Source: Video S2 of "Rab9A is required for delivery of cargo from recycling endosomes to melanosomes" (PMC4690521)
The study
The authors work with cultured immortal mouse melanocytes, either wild-type, depleted of a gene by shRNA (Rab9A, Rab38, Rab32 or VARP), or derived from mouse models of Hermansky-Pudlak syndrome. They ask whether and how Rab9A acts in moving cargo from recycling endosomes to melanosomes, the pigment organelles.

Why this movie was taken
It is the wild-type (melan-Ink4a) reference for similar movies of depleted or mutant cells. Cells were transfected with GFP-STX13 (green), a SNARE protein used to mark recycling endosomes, and filmed alive about 48 h later at 37°C and 5% CO2 on an inverted fluorescence microscope. There is one panel, labelled "WT (melan-Ink): GFP-STX13". The white box marks a region of interest, probably the one enlarged in a figure. Melanosomes are not shown. Image streams were captured over 3-5 min; the frame interval is not stated, and no clock or scale bar is visible in the frames provided.

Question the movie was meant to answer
What do GFP-STX13-labelled structures look like in a wild-type melanocyte, and how do their shape and position change over time?

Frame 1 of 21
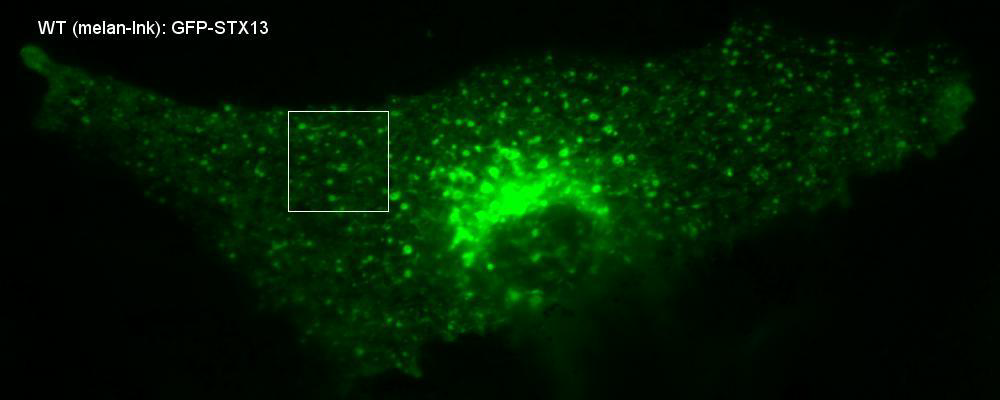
This melanocyte is running an endosomal recycling system that, besides returning membrane proteins to the surface, is known from other work to supply maturing melanosomes with pigment enzymes such as TYRP1 (PMC6280653). STX13, a SNARE in the endosomal membrane, helps drive membrane fusion; tubules form from early/sorting endosomes with the help of BLOC-1 and the motor KIF13A. VAMP7 probably acts as the fusion SNARE at the melanosome, and Rab32 and Rab38, which VARP binds, have been linked both to enzyme delivery and to recovering VAMP7 from melanosomes (PMC10827793). The study asks whether Rab9A acts in this route too. This wild-type cell shows how the compartment behaves with the machinery intact.

At the start, the STX13 compartment has two pools. A dense one caps one side of the dark nucleus, probably recycling endosomes gathered near the microtubule-organizing centre, though overlapping Golgi-region membrane and strong overexpression could add to it, and its members are too crowded to resolve. The other is hundreds of separate endosomes scattered out to both ends of the spread cell, mostly round, with some short, faint elongated elements, including in the boxed region, that may be tubules. Haze at the cell tips may be GFP-STX13 at the plasma membrane or simply thicker cytoplasm. One frame cannot show movement, and with melanosomes unlabelled, delivery to them cannot be seen.

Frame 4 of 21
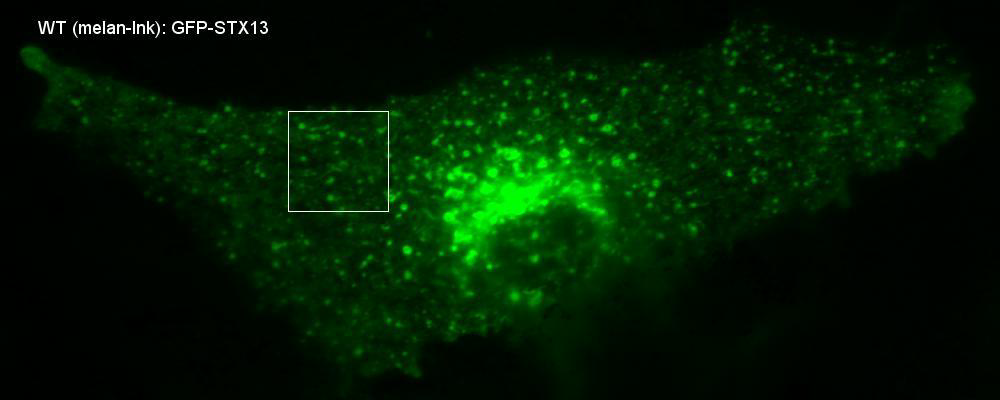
The recycling compartment keeps its overall layout while remodelling locally, as expected if most endosomes, large and small, are tethered or move only in short steps. Most larger endosomes beside the perinuclear pool shift little, and the pool stays against the same side of the nucleus. The bright peripheral puncta are at least as steady: nearly all (about 95%) have a partner in the next frame within half their own diameter, so few of them are travelling over these intervals.

The pool's edge is more dynamic. At one end, a knob of STX13 membrane lengthens into a streak and then looks rounder again, which could be a tubule extending and retracting, or neighbouring endosomes sliding past one another. Fine linear elements also appear near the opposite end of the pool, probably tubules or carriers blurred by fast movement along microtubules.

Some larger endosomes look like rings, consistent with STX13 in a limiting membrane around an unlabelled lumen. In other wild-type melanocytes, STX13 marks such enlarged vacuolar endosomes, taken to be early/sorting endosomes (PMC6280653, PMC6151265), although overexpression may have enlarged these. Far out in the longer cell arm, a rosette of small puncta around an unlabelled centre starts to condense, one punctum brightening as the ring becomes uneven; these endosomes may be gathering or fusing, which the images cannot separate.

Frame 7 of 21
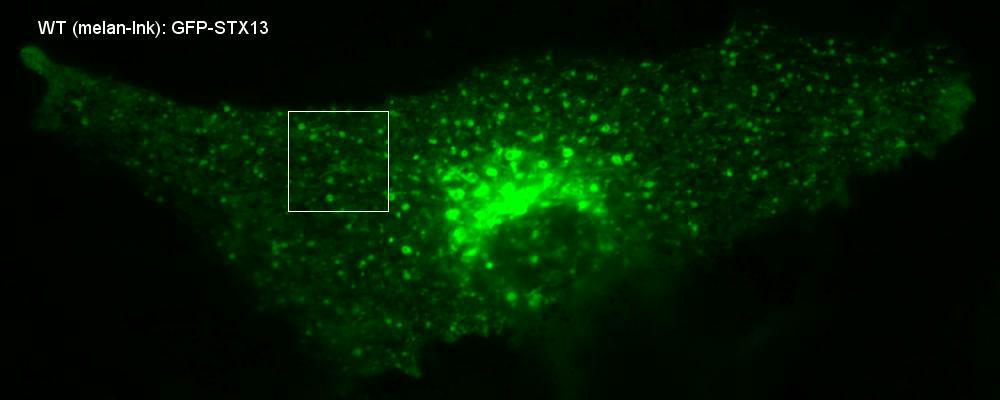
The recycling compartment keeps reshaping its membrane around a nearly stationary set of large endosomes, which fits tethering or crowding near the nucleus. Ring-shaped endosomes beside the pool persist through the interval. Their rims look clearer now, supporting STX13 in the limiting membrane, though a small focus change could sharpen them without any swelling.

A stalk of STX13 membrane between one ring cluster and the pool stays in place but becomes thinner and more uneven. It may be a tubule being stretched or constricted, or simply a row of small endosomes. At the pool's opposite end, an elongated element along the nuclear margin gives way to more separate spots, while fine parallel strands become more evident nearby, probably tubules or fast carriers aligned on microtubules. Just beyond, two endosomes draw together early and then remain side by side as distinct bodies, so they show contact or close approach, not fusion.

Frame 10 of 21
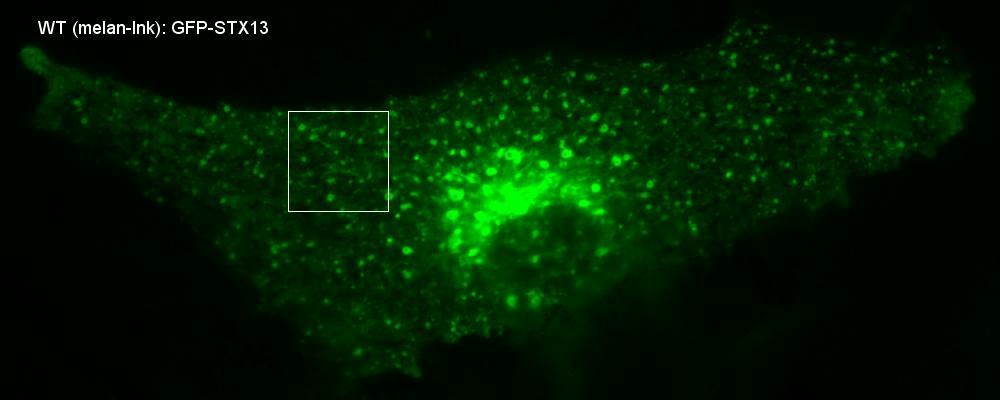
The recycling compartment remodels by local extension, breakage and short-range movement around large endosomes that barely shift. The stalk between the ring cluster and the pool parts in its middle: one piece stays as a stub on the cluster, the far end stays as a distinct bright body near the pool, and a gap opens between them. A tubule dividing would leave this, as would a row of small endosomes moving apart; simple retraction explains it less well, because the far end does not withdraw. On the cluster's other side, a smaller, separate endosome closes the gap and touches the ring by the end.

Beside another large endosome, a narrow projection becomes clearer and persists to the end of the interval, reaching a small spot that was already there. It is either a budding tubule or a small carrier in contact. Such processes could sort STX13 and cargo into carriers, but cargo is not labelled.

At one end of the pool, a compact endosome that had been still at the nuclear margin moves off, covering about two of its own diameters away from the nucleus while dimming, consistent with short-range transport, probably along a microtubule. Across the nucleus, a faint spot brightens steadily and then elongates, perhaps an endosome entering the focal plane. The peripheral endosomes keep their wide distribution, with no net shift toward or away from the nucleus.

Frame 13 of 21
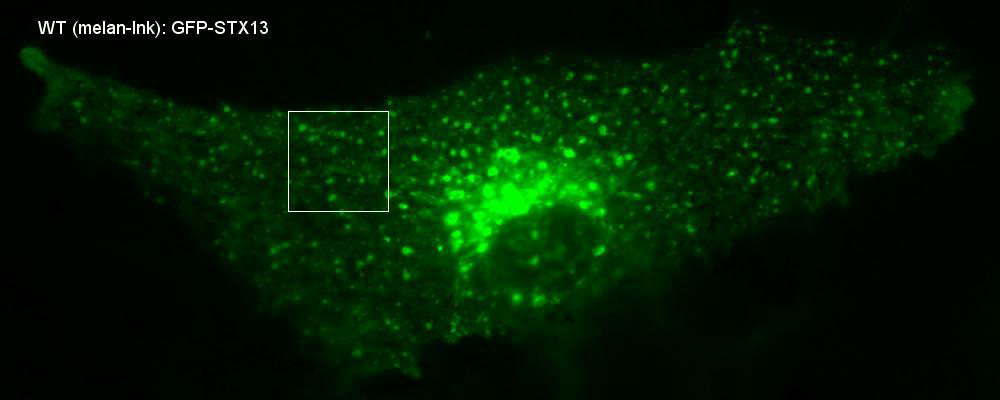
The recycling compartment moves one endosome over a distance while its larger members stay almost fixed. The compact endosome that had left the nuclear margin keeps going away from the nucleus, briefly drawn out along its path, and by the last frame lies about four of its own diameters from where it started. Its steady direction and its elongation on the way suggest motor-driven movement along a microtubule, although crowding there makes its identity probable rather than certain. Around it, crowded endosomes separate enough to show fine oblique strands, probably STX13 tubules or aligned small carriers.

Elsewhere, contacts form and fail. The projection beside one large endosome weakens, leaving a compact body and a faint separate spot, as if a small carrier had lost contact or a tubule had parted. The smaller endosome beside the ring is now continuous with it, which could be docking or fusion. Across the nucleus, the endosome that had been brightening becomes one of the clearest bodies there. In the long cell arm, the rosette of puncta has dwindled to a bright spot with weaker remnants, as gathering or fusion would produce.

The pool's opposite arm loses part of its dense core and looks more fibrous, consistent with membrane loosening into tubules or moving slightly out of focus. Cargo transfer remains untested.

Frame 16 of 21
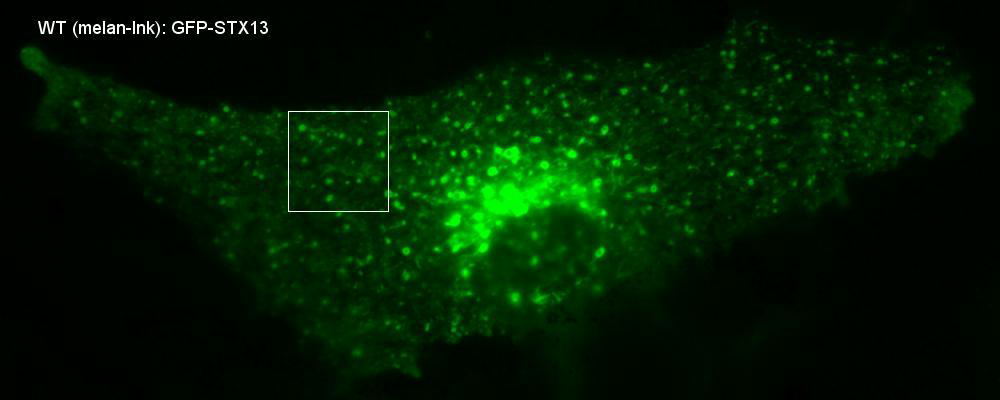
The recycling compartment pulls its endosomes into new shapes without moving them far. One large round endosome near the pool becomes angular and its neighbours draw out into oblique streaks, suggesting membrane pulled along microtubules by motors. The smaller endosome that had joined the ring cluster is drawn outward, so the cluster gains a thicker side arm ending in a knob while the fine spike beyond it is lost. The ring itself stays put, which fits a docked endosome under tension better than a new tubule, though either is possible.

The endosome that had travelled from the nuclear margin comes to rest as a compact, bright spot, so its run has stopped and it may now be tethered. A thin sideways streak appears briefly from the large endosome that had carried the projection, perhaps another short-lived tubule.

The pool's arm along the nuclear margin stays loose. Its density dips slightly and then returns to about its starting level, so it has neither dispersed further nor clearly refilled. Its fine streaks probably reflect tubules and small endosomes shifting within it, although a small focus change could look the same. Most large endosomes hold their places, so remodelling still occurs around nearly fixed bodies.

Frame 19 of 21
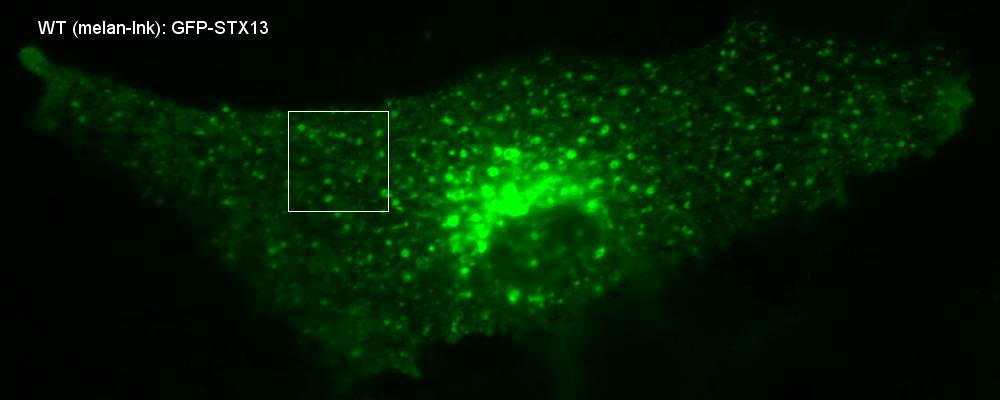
The perinuclear pool gathers membrane in its arm along the nuclear margin, which had been loose. A denser strip appears beside the core in the first frame of the interval, then becomes a thicker, more continuous band joined to it. The inner arm gains about a tenth in signal while the part just beyond it loses somewhat less, as if tubules and small endosomes had shifted toward the core, perhaps drawn inward by dynein. Overlap or a focus shift could look the same, since the whole cell also brightens slightly at that step, and fusion cannot be resolved. At the arm's far end, an endosome that is briefly elongated along the nuclear edge becomes a compact spot.

Elsewhere, fine processes are withdrawing or being lost from view. The oblique streaks at the pool's other end soften into rounder bodies, and a thin, wavy extension across the nucleus breaks up into faint spots. Retraction, scission or defocus could each contribute. The ring cluster's side arm narrows at its base while its knob stays bright, so the docked endosome partly separates from the ring again; contact rather than complete fusion is the simpler reading. Most large endosomes still hold their places, and the peripheral population shows no net shift.

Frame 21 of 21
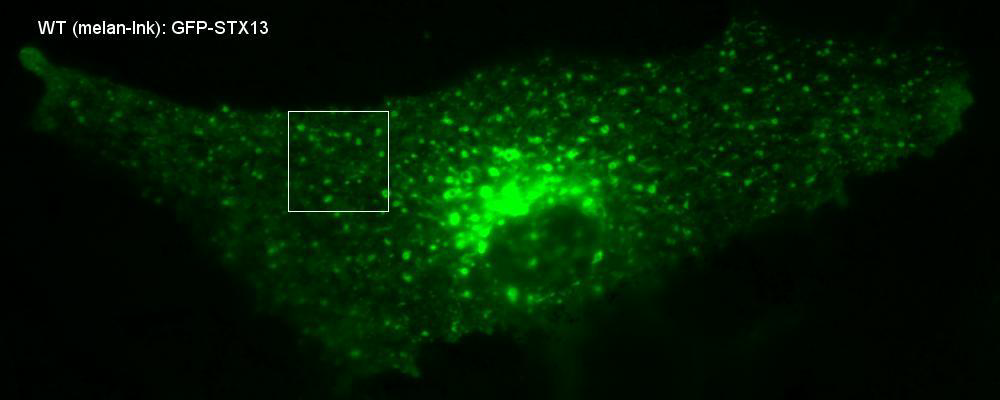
The recycling compartment ends the movie still rearranging membrane locally, with no net relocation. The arm along the nuclear margin keeps its dense inner band, while the part beyond it resolves into a row of separate bright endosomes rather than losing membrane. The regrouping therefore largely holds, with tubules and small endosomes probably still sorting into place, though a focus change could sharpen the row. Across the nucleus, a short bar fades and a thin oblique strand appears beside it, so the extension that had broken up may have re-formed as a tubule or aligned carriers.

The ring cluster persists and its side endosome becomes continuous with it again, so that contact is reversible within the movie. Below the cluster, a faint bridge toward the pool appears where the earlier stalk had parted and weakens by the last frame. A group of endosomes beside the pool now shows a clearer ring. Most large bodies hold their places, while fine linear elements are visible in the peripheral cytoplasm. Overall, this wild-type cell combines nearly fixed endosomes, central and peripheral, with contacts and tubule-like processes that come and go; whether these deliver cargo to melanosomes is not shown.

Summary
Recycling endosomes sort membrane proteins into tubules and small carriers; in melanocytes, other work shows that this route also supplies pigment enzymes to melanosomes (PMC6280653). STX13 is a SNARE that supports fusion along it. Times are frame numbers, because no clock is shown; if the 21 frames evenly span the 3-5 min stream, they are about 9-15 s apart.

Throughout, the cell keeps a dense STX13 pool against one side of the nucleus and hundreds of scattered endosomes. Most endosomes, large or small, hardly move, probably because they are tethered or crowded, and several near the pool show as rings. Local events go on around them. A stalk between the ring cluster and the pool parts in its middle (frames 8-10), leaving a stub and a separate body. A smaller endosome joins the ring cluster (by frames 10-12), is drawn out, partly separates (frames 17-19) and rejoins. One endosome leaves the nuclear margin after frame 7 and travels about four of its own diameters before stopping near frame 14. In the long cell arm, a rosette of puncta condenses, mostly into one bright spot (frames 1-14). The pool's arm along the nuclear margin loosens modestly by frame 13 and regains density at frames 17-19. The compartment thus remodels without relocating, although small focus shifts may contribute.

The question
The movie answers this largely for round structures and only partly for tubules. Wild-type STX13 structures are mostly round: a packed perinuclear pool, larger endosomes around it, some ring-shaped (frames 7, 16 and 21), and smaller peripheral puncta. Faint linear elements, probably tubules, accompany them, such as the stalk of frames 1-8 and short oblique strands near the pool in frame 13. Most endosomes can be followed between successive frames, typically moving less than a fifth of their diameter. Those tracked to the end finish about half a diameter from where they began, and the distribution does not shift. A few move further, in either direction. Buds on such endosomes last under 20 s in related work (PMC6280653), so carriers that fast could be missed, and fission and fusion stay unresolved. Melanosomes are not shown, so delivery is untested, and one wild-type cell says nothing about Rab9A without the depleted cells.

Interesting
1. Large ring-shaped endosomes persist beside the pool (frames 7-21). They match the STX13-positive vacuolar early/sorting endosomes described in wild-type melanocytes (PMC6280653, PMC6151265), but endosomes swollen by overexpression or STX13 retained on melanosomes remain possible. The rings are clear, their identity here is not. Test by imaging endogenous STX13, early endosomal markers, TYRP1 and pigment in the same cell.

2. A peripheral rosette of puncta around an unlabelled centre condenses, one punctum brightening early and the rest fading or merging by about frame 14. Small endosomes could be fusing or gathering on one organelle, or STX13 domains on one large endosome could be coalescing. I am confident of the condensation and unsure of the cause. Test with faster volumetric imaging, a pigment or lumen label, and photoconvertible STX13 to see whether membrane mixes.

3. Larger endosomes concentrate near the nucleus and small puncta dominate the periphery, yet the peripheral ones are at least as steady and persist longer as trackable spots. Size therefore does not predict mobility here. Maturation or inward gathering could set the size pattern, and peripheral puncta may be tethered stations rather than travelling carriers; crowding shortens tracks near the nucleus. Test by tracking at short intervals against nuclear distance, with pulse-chased transferrin and labelled microtubules and actin.

